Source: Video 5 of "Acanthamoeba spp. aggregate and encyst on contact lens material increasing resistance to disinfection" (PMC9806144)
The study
The authors film six strains of Acanthamoeba, a free-living amoeba that can infect the cornea, on different contact lens materials, and also test gene expression and disinfection.

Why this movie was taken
It is one of six matching movies, one per strain; this should be ATCC 50703 (A. lenticulata, genotype T5, from a human nose). About 3,000 trophozoites (the motile form) were put in each well in ¼ Ringer's solution, without nutrients. Eight labelled panels: lehfilcon A, comfilcon A, senofilcon A, samfilcon A, fanfilcon A, omafilcon A, etafilcon A, and No Lens (polystyrene well). Brightfield, 4×, stitched 2×2, converted to binary: white is amoebae, black is background. No fluorescent markers. Lenses are curved bowls; a slight wrinkle can give a ring pattern. One image per 3 min for 12 h, then 30 min blocks at 24, 48 and 72 h, so time jumps. Clock printed; scale bar 2000 µm.

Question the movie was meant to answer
How are the amoebae distributed on each surface over 72 h, and does this differ between materials?

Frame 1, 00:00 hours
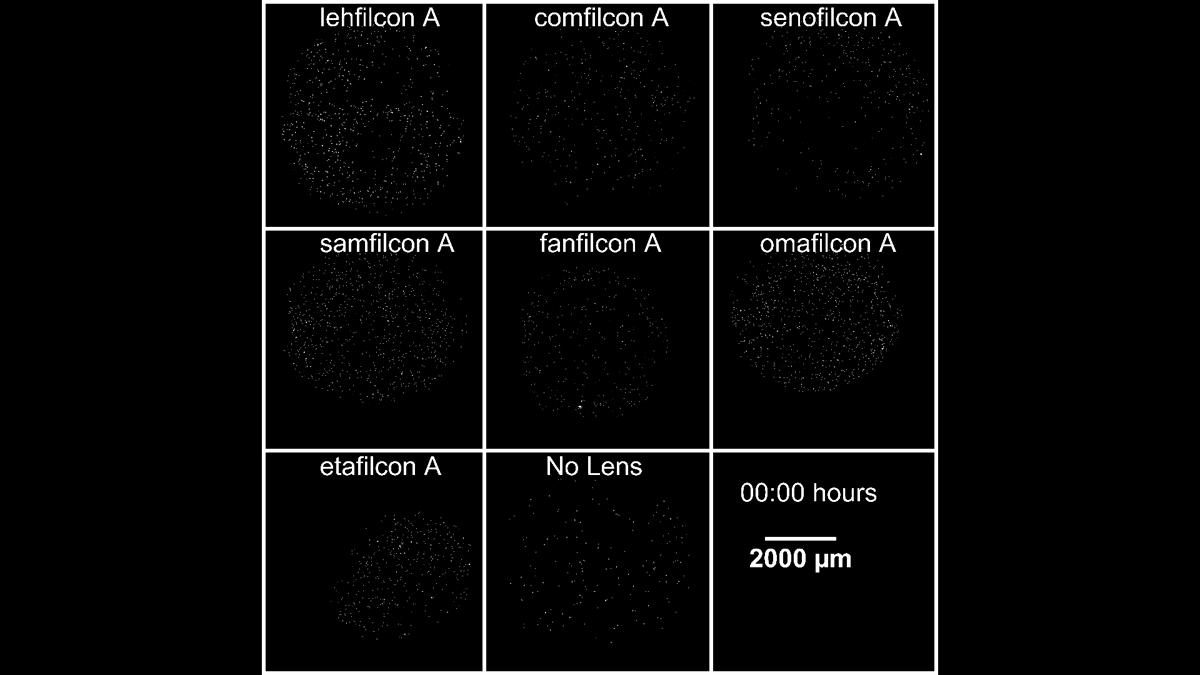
Each dot is probably a single *Acanthamoeba* trophozoite, a motile cell averaging about 16 µm across in this T5 strain (PMC12626805), so position is resolved here but cell shape is not. From other work, these cells crawl by actin-driven protrusion, grip surfaces through spiny acanthopodia and a mannose-binding surface protein, and normally graze on bacteria. Here they have only dilute Ringer's solution, so they must live on reserves. Starvation can drive *Acanthamoeba* to round up and encyst, but T5 was among the least ready to do so, under 20% within 72 hours in that study. The experiment asks whether lens chemistry and surface texture change how firmly the cells attach, how they roam, and whether they stay dispersed or gather into aggregates, which could carry a larger dose to the cornea.

At time zero the amoebae are mostly solitary and scattered over every surface, as expected of a freshly settled suspension. The only hints of contact are a compact bright spot near the fanfilcon A rim and a few close neighbours elsewhere. Although wells received similar inocula, cells look denser on lehfilcon A, samfilcon A and omafilcon A than on the bare polystyrene. That need not mean stronger adhesion: a curved bowl probably funnels settling cells, and thresholding may miss out-of-focus ones. The sparse middle of senofilcon A could likewise reflect lens shape. These uneven starting densities matter, because crowded cells will meet more often by chance.

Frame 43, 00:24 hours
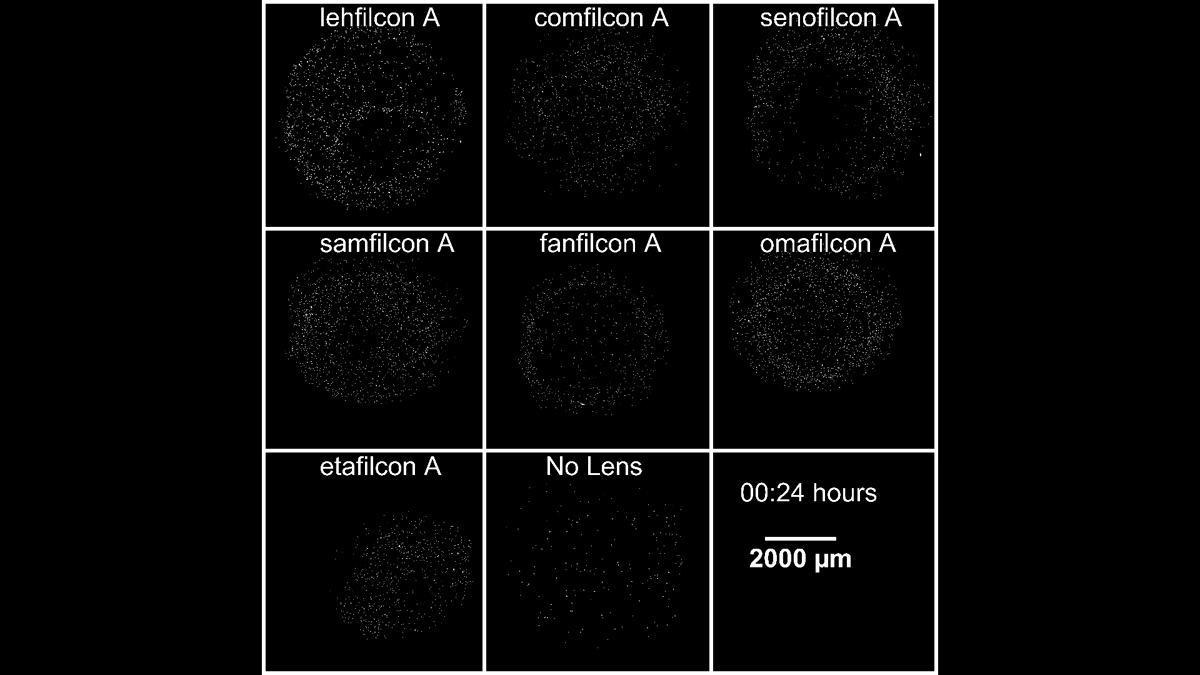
Trophozoites are still arriving on the lenses and probably beginning to grip and crawl. Detected cells increase steadily over 24 minutes, most clearly on comfilcon A and senofilcon A, and also on lehfilcon A, samfilcon A and omafilcon A. Division cannot explain this: even well-fed *Acanthamoeba* typically take many hours to double, and these cells have no food. Late settling into the bowls is the likeliest source, though cells coming into focus or changing contrast as they flatten could add to the count. The bare polystyrene shows no comparable rise, but its dots are rearranged, consistent with individual crawling.

The added cells make an outer band denser than the middle on senofilcon A, omafilcon A and fanfilcon A. Lens curvature or wrinkling could produce this without any preference by the amoebae. They remain dispersed, with no new large aggregates. The time-zero densities I described were therefore incomplete samples of the inoculum, not settled starting densities.

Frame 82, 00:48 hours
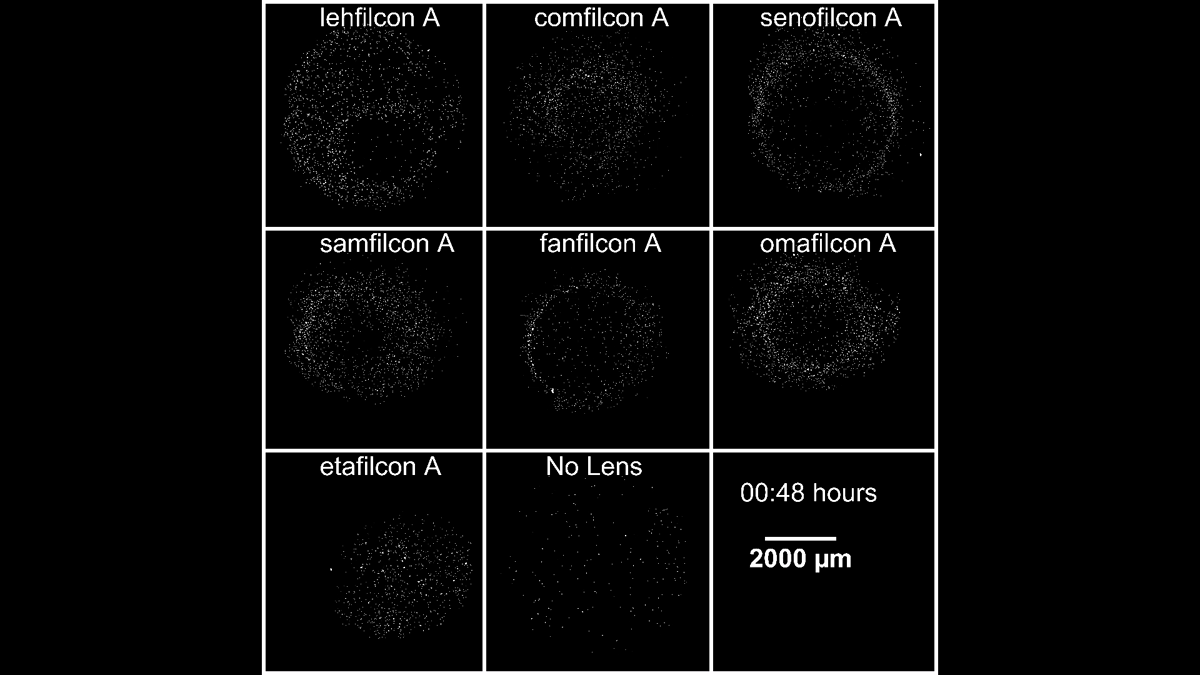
The amoebae are now redistributing into bands on several lenses, while more cells keep appearing: over these 24 minutes the detected cell signal rises by about 60% on senofilcon A, 45% on comfilcon A and 30% on omafilcon A, but hardly at all on polystyrene. On senofilcon A a broad outer scatter narrows progressively into a ring. On fanfilcon A cells line up along one side of the rim, on omafilcon A a dense ring forms further inward, and on comfilcon A a ring appears late in the interval. Crawling is fast enough to do this. On polystyrene, cells that can be followed typically move about 85 µm between images, nearly 30 µm/min, against roughly 12 µm/min for other strains (PMC8398851) and in line with T5 being the fastest genotype tested (PMC12626805). Cells on a slope could also slide or be carried by fluid into a trough. My earlier idea of simple funnelling into a bowl fits poorly, because the rings surround sparser middles.

Cells on bare polystyrene stay scattered, so the lens probably provides the guide, through wrinkling as much as chemistry. Etafilcon A also remains unringed. The compact fanfilcon A spot travels about 900 µm along the rim, close to the speed of a single cell; it could be a small clump, but active movement is unproven. Most cells remain separate, so banding is not yet aggregation.

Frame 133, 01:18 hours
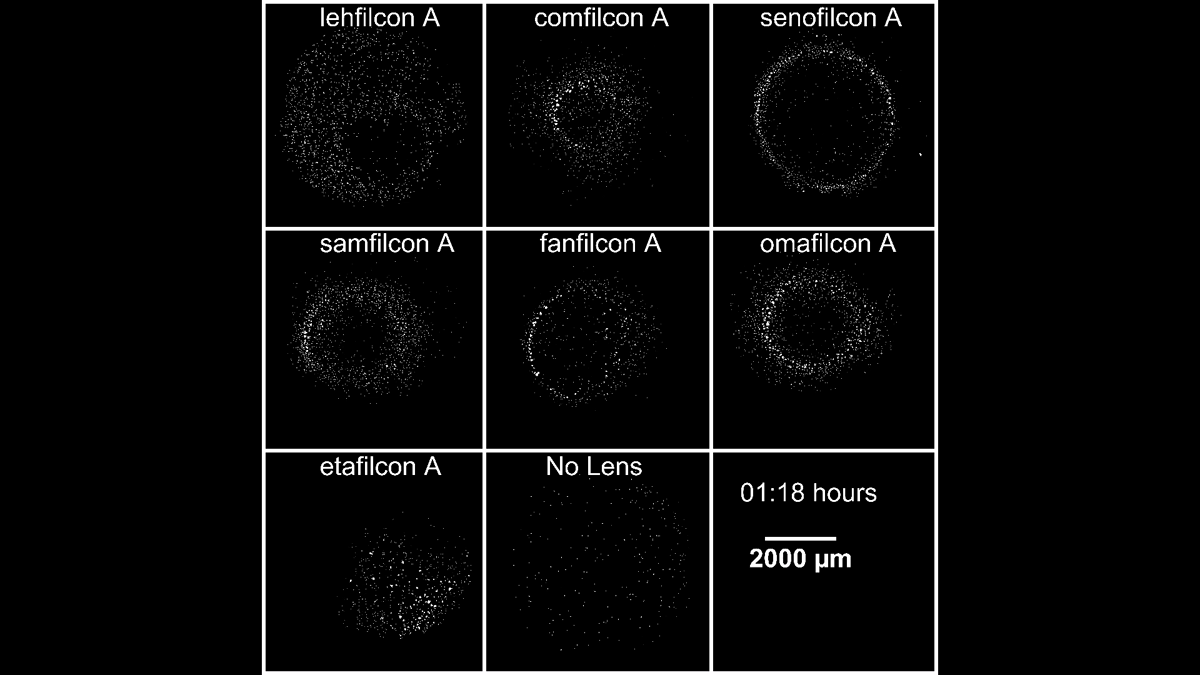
The amoebae are now starting to gather into small clumps, and this depends on the surface. On etafilcon A, larger objects appear across the lens from about 01:03 and concentrate toward one side while the opposite side thins. Etafilcon A still has no ring, so a continuous circular trough is not required for clumping, although a local slope could still help. On omafilcon A, comfilcon A and fanfilcon A, bright clusters build within the bands as surrounding cells thin out. Senofilcon A instead sharpens into a thin, nearly complete ring.

Lehfilcon A argues against my earlier emphasis on crowding: its many cells remain separate. They are not spread evenly, though. A cell-poor disc off centre empties further, from about 0.7 to 0.6 of the average density, and cells gather along its edge, probably at a fold, without clumping. The sparser cells on polystyrene also stay apart. Trophozoites elsewhere probably crawl, meet and hold on through surface adhesion. However, thresholding merges touching cells, so firm adhesion is unproven. Clumping this early need not signal encystment, which usually takes many hours or days.

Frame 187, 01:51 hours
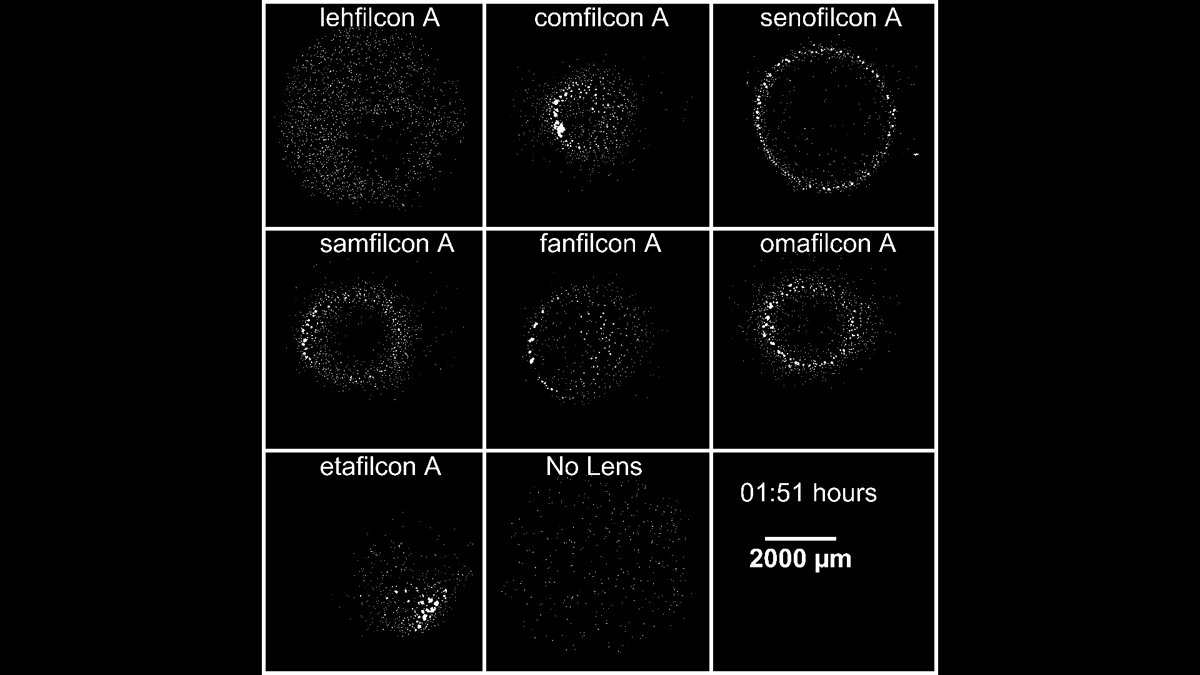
The amoebae are now coarsening their small clumps into fewer, larger aggregates. On comfilcon A, beads along one arc of the ring enlarge steadily, then by 01:51 neighbours fuse into a mass roughly 500 µm long. Etafilcon A clumps also merge as the surrounding scatter thins. The fanfilcon A rim line breaks into discrete clusters while many small clumps appear across its interior, so gathering there does not need a crowded rim. Beads grow on omafilcon A, on samfilcon A and, more weakly, around senofilcon A. Recruitment and merging explain this better than division.

Such coarsening is expected if cells hold one another more strongly than the lens, though crowding in a trough could also drive it. The largest clusters lie on the same side of comfilcon A, samfilcon A, fanfilcon A and omafilcon A, so tilt or fluid flow may help carry loosely attached clumps. Lehfilcon A remains dense yet dispersed, strengthening the case against crowding alone. Its phosphorylcholine-polymer surface binds far fewer bacteria than most of these lenses (PMC10056565), so a firmer grip on the lens is not the obvious reason; weaker cell-cell attachment is equally possible. Polystyrene shows about half as many cells again, perhaps because they change contrast, but no clumping.

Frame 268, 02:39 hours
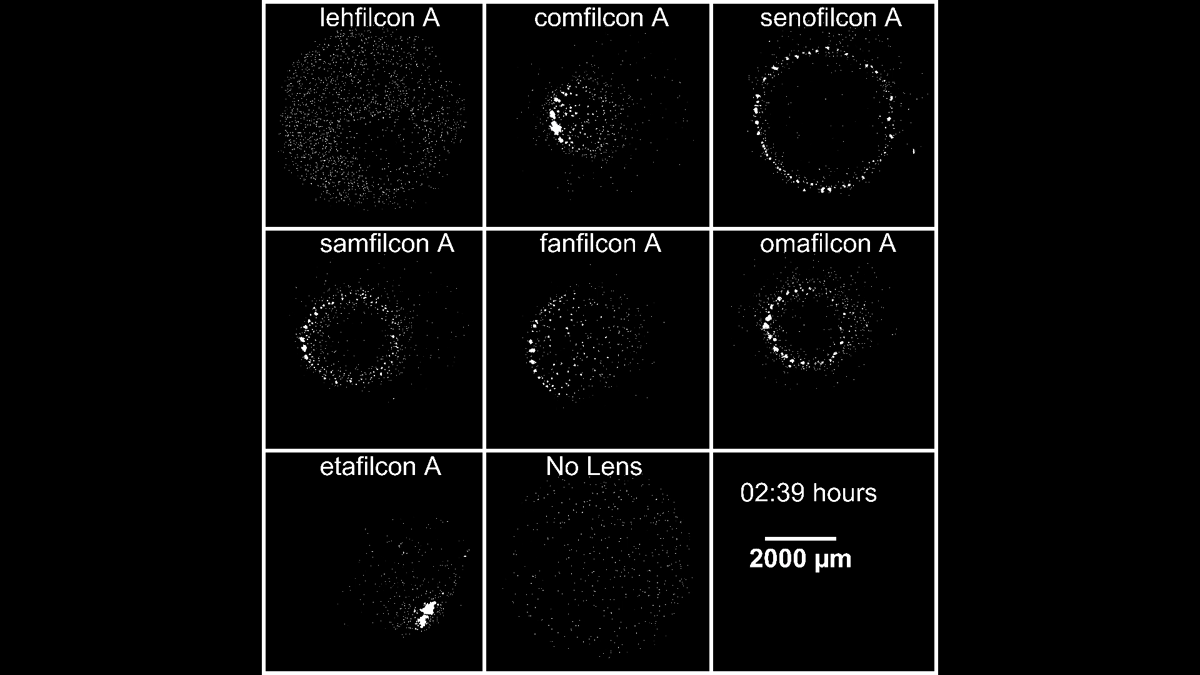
The amoebae are now collecting into local aggregates at different rates on different lenses. On etafilcon A, the clumps fuse first into two masses by about 02:06, and these join by about 02:30 into one elongated mass almost 900 µm long while nearby loose cells dwindle. Such merging suggests that cell-cell attachment holds, although cells may also pile up in a low spot, and a binary image cannot show depth or cell number.

Senofilcon A shows an earlier stage: its nearly continuous ring breaks into spaced beads as cells between them disappear, probably because each clump recruits its neighbours. Similar beads sharpen on samfilcon A and omafilcon A. The small interior clumps on fanfilcon A persist while its rim clusters stay separate, so rim crowding is not essential. Etafilcon A's mass lies on a different side from the other large clusters, weakening my suggestion of a shared tilt or flow. Cells on lehfilcon A and polystyrene remain dispersed.

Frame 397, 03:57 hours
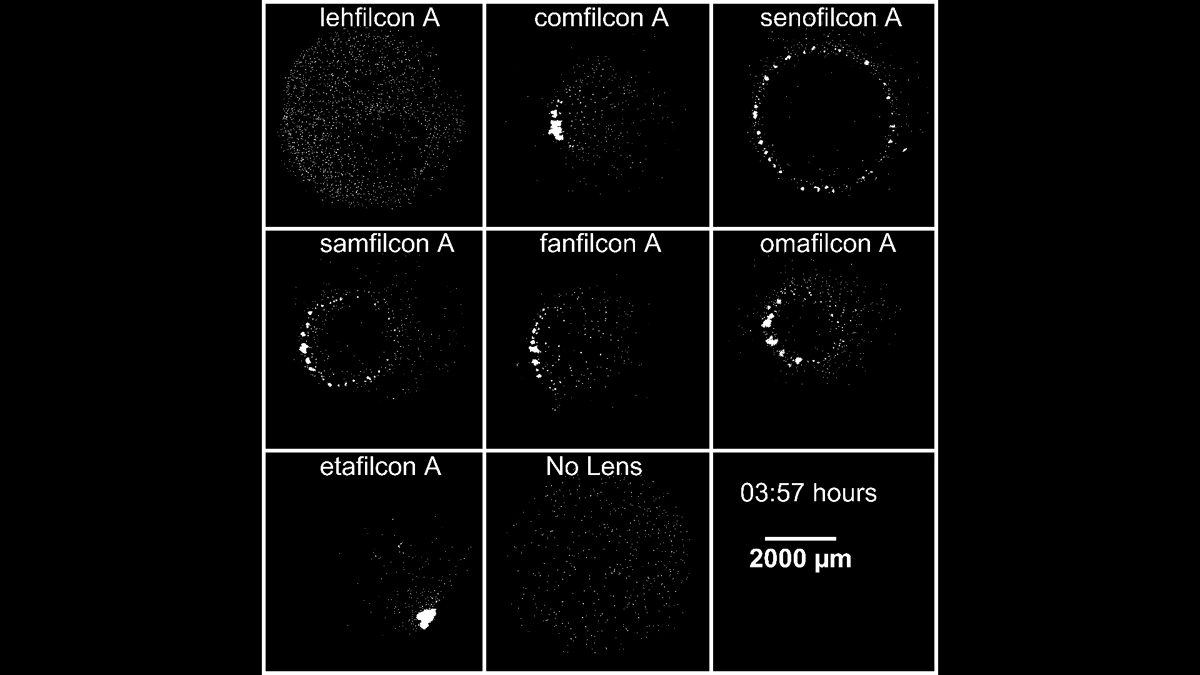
The amoebae are now concentrating into fewer, larger aggregates, with large clumps growing while small ones disappear. On comfilcon A, the beaded arc draws together stepwise, so that by about 03:18 one lobed mass dominates with a single bead beside it. Omafilcon A beads fuse into a few big clumps on one side as those on the opposite side fade, and samfilcon A follows more weakly. On fanfilcon A, rim clusters enlarge while the interior clumps dwindle.

Small clumps could crawl or slide into larger ones, but some probably break up: comfilcon A's interior clumps give way to fine, widely scattered dots. Cell-cell attachment may therefore be reversible, with cells lost from small clumps and retained in large ones. Growth on the same side of these four lenses keeps tilt or flow plausible, but senofilcon A's beads coarsen around the whole ring and etafilcon A's mass compacts elsewhere. Cells on lehfilcon A and polystyrene still do not clump, so simple lack of time looks less likely.

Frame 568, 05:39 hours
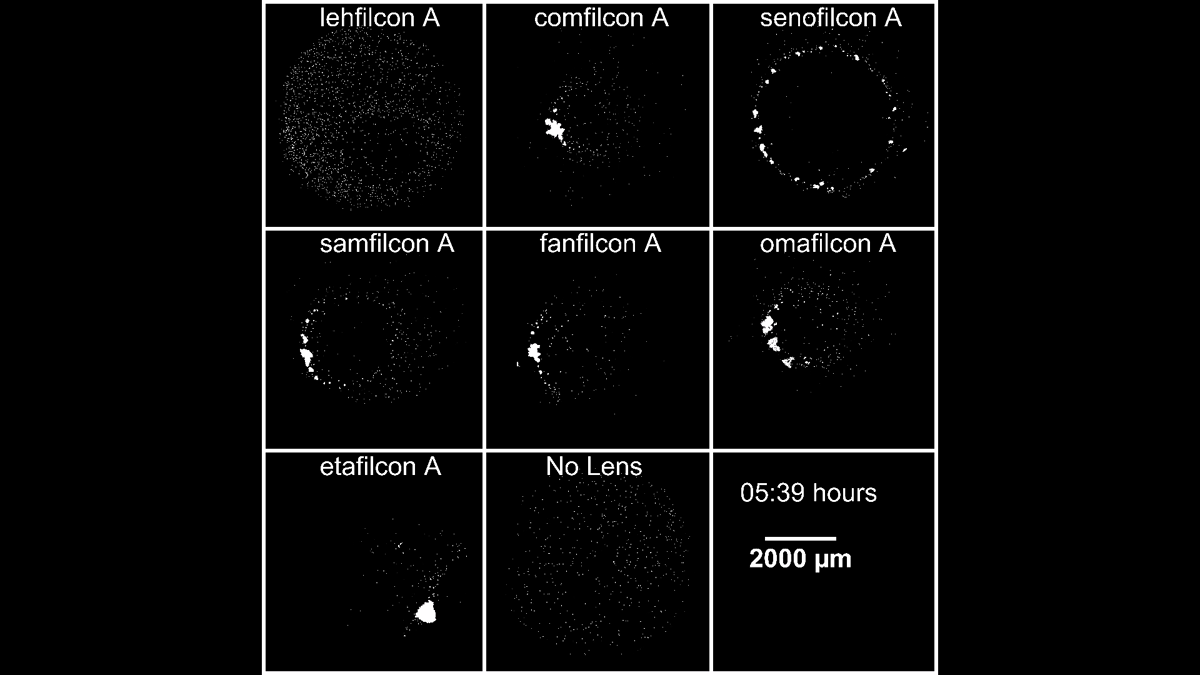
The amoebae continue to coarsen into fewer masses, now mostly by slow fusion of neighbouring clumps. On fanfilcon A, adjacent rim clusters join into one dominant mass, and samfilcon A beads fuse into an elongated one as clumps elsewhere on its ring fade. Comfilcon A's mass absorbs its neighbouring bead by about 04:48, then keeps changing outline. Omafilcon A still holds about three large clusters. Etafilcon A's aggregate passes from lobed to compact and smoother-edged, as expected if cells maximise contact with one another, although settling into a low spot could look similar.

Senofilcon A's beads also become fewer, with several of the largest now on the side favoured by the four clustered lenses. This weakens my use of its ring as evidence against a shared tilt or flow. Scattered single cells persist beside the aggregates, so recruitment is incomplete, perhaps balanced by cells leaving. Lehfilcon A and polystyrene cells remain dispersed, so the surface-dependent difference holds beyond five hours.

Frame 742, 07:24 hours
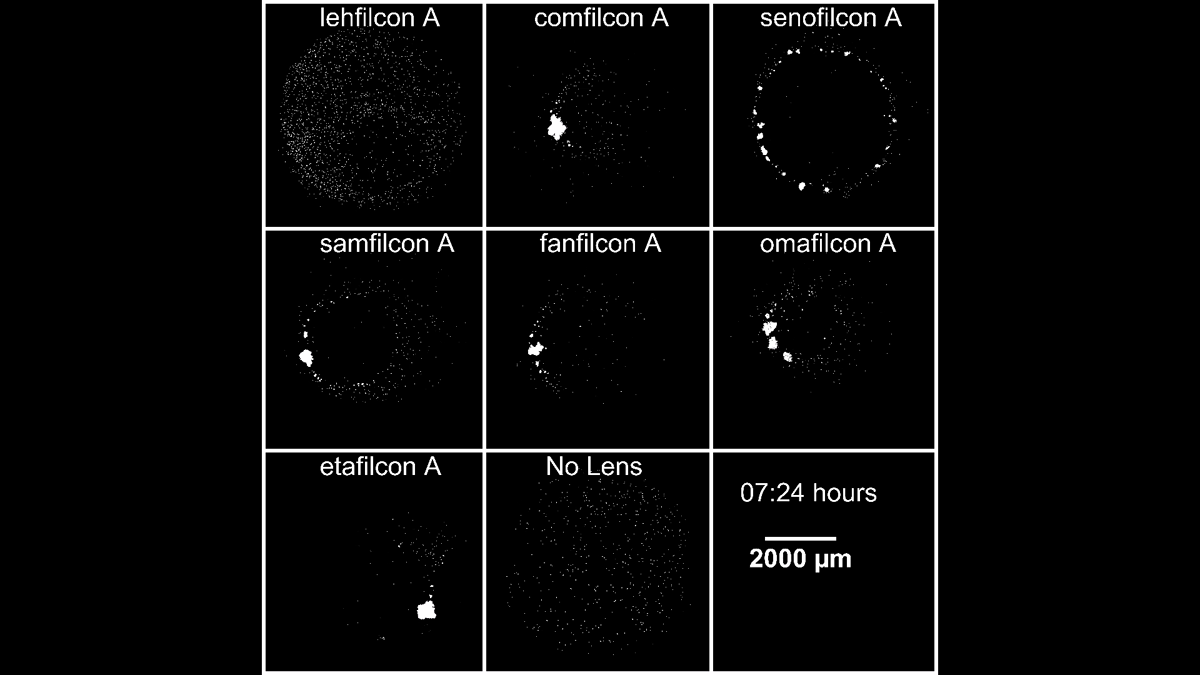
The amoebae have entered a slower phase, remodelling established aggregates more than making new ones. On samfilcon A, the elongated mass draws into a compact clump by about 06:30 and then holds its place. Comfilcon A's mass stays put but repeatedly changes outline, probably because live trophozoites still crawl, join and leave at its edge. Senofilcon A beads keep merging locally, most clearly where several become two, yet clumps persist around the ring, probably because its gaps limit encounters.

Proximity does not ensure fusion: omafilcon A's two largest clusters nearly touch around 06:00 but remain distinct at 07:24, while a third, outlying cluster only begins moving toward them after 07:00. Grip on the lens or lens shape may hold them apart. Etafilcon A's mass turns lobed again, so its earlier smoothing was not the steady compaction I suggested. Fanfilcon A's also becomes irregular without clear growth. Separate objects on comfilcon A, fanfilcon A, omafilcon A and senofilcon A fall by roughly 13-22%, while the comfilcon A and samfilcon A masses cover about a fifth more area, so slow recruitment probably continues. Lehfilcon A and polystyrene cells stay dispersed.

